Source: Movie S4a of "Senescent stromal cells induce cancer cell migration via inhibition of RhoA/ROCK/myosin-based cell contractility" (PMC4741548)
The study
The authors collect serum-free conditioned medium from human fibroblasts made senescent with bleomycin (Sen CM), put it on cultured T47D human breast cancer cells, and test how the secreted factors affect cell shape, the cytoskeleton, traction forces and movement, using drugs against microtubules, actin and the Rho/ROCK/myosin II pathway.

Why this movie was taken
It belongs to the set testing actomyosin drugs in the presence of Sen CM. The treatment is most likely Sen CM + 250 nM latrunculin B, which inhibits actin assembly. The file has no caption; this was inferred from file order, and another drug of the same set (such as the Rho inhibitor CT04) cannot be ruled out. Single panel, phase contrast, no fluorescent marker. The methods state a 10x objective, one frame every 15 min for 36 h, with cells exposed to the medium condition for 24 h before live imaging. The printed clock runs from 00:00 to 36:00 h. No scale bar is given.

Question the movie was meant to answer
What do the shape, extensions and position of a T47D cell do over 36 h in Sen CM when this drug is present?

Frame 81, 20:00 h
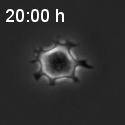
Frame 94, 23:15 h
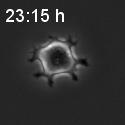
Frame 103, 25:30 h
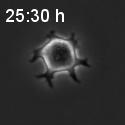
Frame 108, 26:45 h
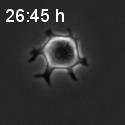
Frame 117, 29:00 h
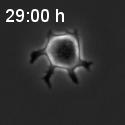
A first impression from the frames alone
The body rounds up while its shafts stay attached, which argues against strong tension along them. At 20:00 the body is a polygon whose corners point into the feet. From about 32:45 to 36:00 it is a smooth oval, and the left and lower shafts join it almost without a cone or corner. My notes explained the lengthening shafts as drawn out under residual tension. A strongly tensed shaft should pull a soft cortex into a corner, as it seemed to do earlier. The shafts may have become slack tethers or stiff, possibly microtubule-filled struts, or the cortex may have stiffened. The coupling between body and feet therefore seems to change during the movie. The cause is inference.

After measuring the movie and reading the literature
Cell body rounds up while attached arms persist
In one breast cancer cell, probably treated with an actin-blocking drug, the body loses most of its corners late in the movie while its arms stay attached, but this shape change does not show whether the arms have stopped pulling.

The first reader saw a many-cornered cell body become a smooth oval while its arms stayed attached, and took this as evidence against strong tension. The tests that could decide this (cutting an arm, traction maps, labelled microtubules or actin, height) cannot be run here. The one coupling test possible, ring shape against arm positions, showed no clear decline. The rounding itself is real in 1 of 1 cell; what it means is untested.

The treatment is most likely Sen CM plus latrunculin B: s012 is the file missing from the list and falls at S4a in legend order. Angularity of the bright ring was 0.058 at 20 h, 0.073 at 21 h and 0.016-0.021 after 32.5 h, and a second contour agreed. The decline was not steady: it dipped at 27 h and recovered at 29 h. Earlier frames were also less angular than at 20 h, though not as round as the end. The ring became sharper, so late defocus is unlikely, and the cell looks the same on both sides of the foreign frame at 30:30.

Cone loss holds for 1 of 3 arms. The left neck narrows from 7-8 px at frames 107-121 to about 4 px, though two earlier frames also gave narrow values at that offset and ring curvature there overlaps before and after. The lower-left arm keeps a weak flare. The lower-right arm keeps a clear one at 36 h (8.0 px near the body, 5.2 px further out). The three arms are nearly straight late (arc/chord 1.00-1.12), which gives no sign of slack, but adhesion could hold a slack arm straight.

A missing corner does not by itself mean missing tension: the bright ring marks the thick part of the body, and an arm may be tied to a thin basal edge outside it (inference). My best guess, about 50%, is that the body withdraws from its footing and its thick part relaxes while remaining arms stay anchored. Against this, movement was also slow at 20-22 h, when the body was most angular. Struts, slack arms and a stiffer cortex all remain open.

None of 5 other movies shows this in sampled frames, but none is a latrunculin movie. The paper reports more, shorter extensions and blocked migration; its Figure 4 shows a fixed LatB cell with tubulin-rich arms. Nothing read there describes rounding over time. The nearest opened paper shows rounding with attachments left behind, but there latrunculin hindered it. What remains new is a single-cell observation of modest interest.

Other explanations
1) Slack tethers, 12%. For: left cone lost. Against: no late buckling (arc/chord 1.00-1.12), flare at the lower-right base. Adhesion could hold a slack arm straight, so this is not excluded.
2) Stiff microtubule-filled struts, 13%. For: straight lasting shafts; Figure 4a shows tubulin-rich arms in a fixed LatB cell. Against: those arms are curved; no tubulin label here.
3) Stiffer or recovered cortex, for example drug losing potency, 10%. For: rounding normally uses actomyosin (LatB and Y27632 impaired it in detaching HeLa cells). Against: no actin label, drug age not stated.
4) Optical artefact as the main cause of the apparent rounding, 5%. Against: sharper ring late; frames 121-122 and 124-126 match across the foreign frame. A cone hidden at the left junction is a separate, unexcluded possibility.
5) Other, including early cell-cycle or stress rounding, 10%. Not tested; no division or death is seen by 36 h.

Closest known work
Nearest opened: PMC10165398 (passages). Same: interphase cells round while attached fibres are left behind after partial loss of adhesion. Differs: HeLa, Accutase, minutes, and LatB or Y27632 impaired rounding. Left as new: only that one cell, probably in latrunculin, rounded over hours with thick arms attached and with unequal junction changes.
PMC4741548 (source, opened): same movie set, microtubule-rich extensions with LatB; no rounding over time.
PMC4467435 (opened, passages): ROCK inhibition weakens the cortex and lets microtubules push out protrusions in suspended breast cancer cells.
PMC7490296 (opened, passages): review of process tension and reduced adhesion moving the neuronal soma.
Abstracts only, not opened: PMC11790904, PMC11524191, PMC4148660. Searches 21, 22, 23, 27, 28, 31, 32, 33, 37 (openly licensed titles and abstracts) showed no paper on corner loss at shaft bases under latrunculin.

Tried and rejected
Outer dark-line tracing followed the halo and was dropped. The first ring tracer jumped to web halos in early frames and was replaced by a backward tracer, which is still less reliable before about frame 17. Per-shaft ring curvature was too noisy to time the cone loss and did not separate before from after. Ring-shape/shaft correlation gave no clear decline, which counts against a general loss of coupling. Blur and ring-width controls argued against defocus. The search for a cone-to-tube membrane transition gave no usable source. The other movies were judged by eye, not measured.

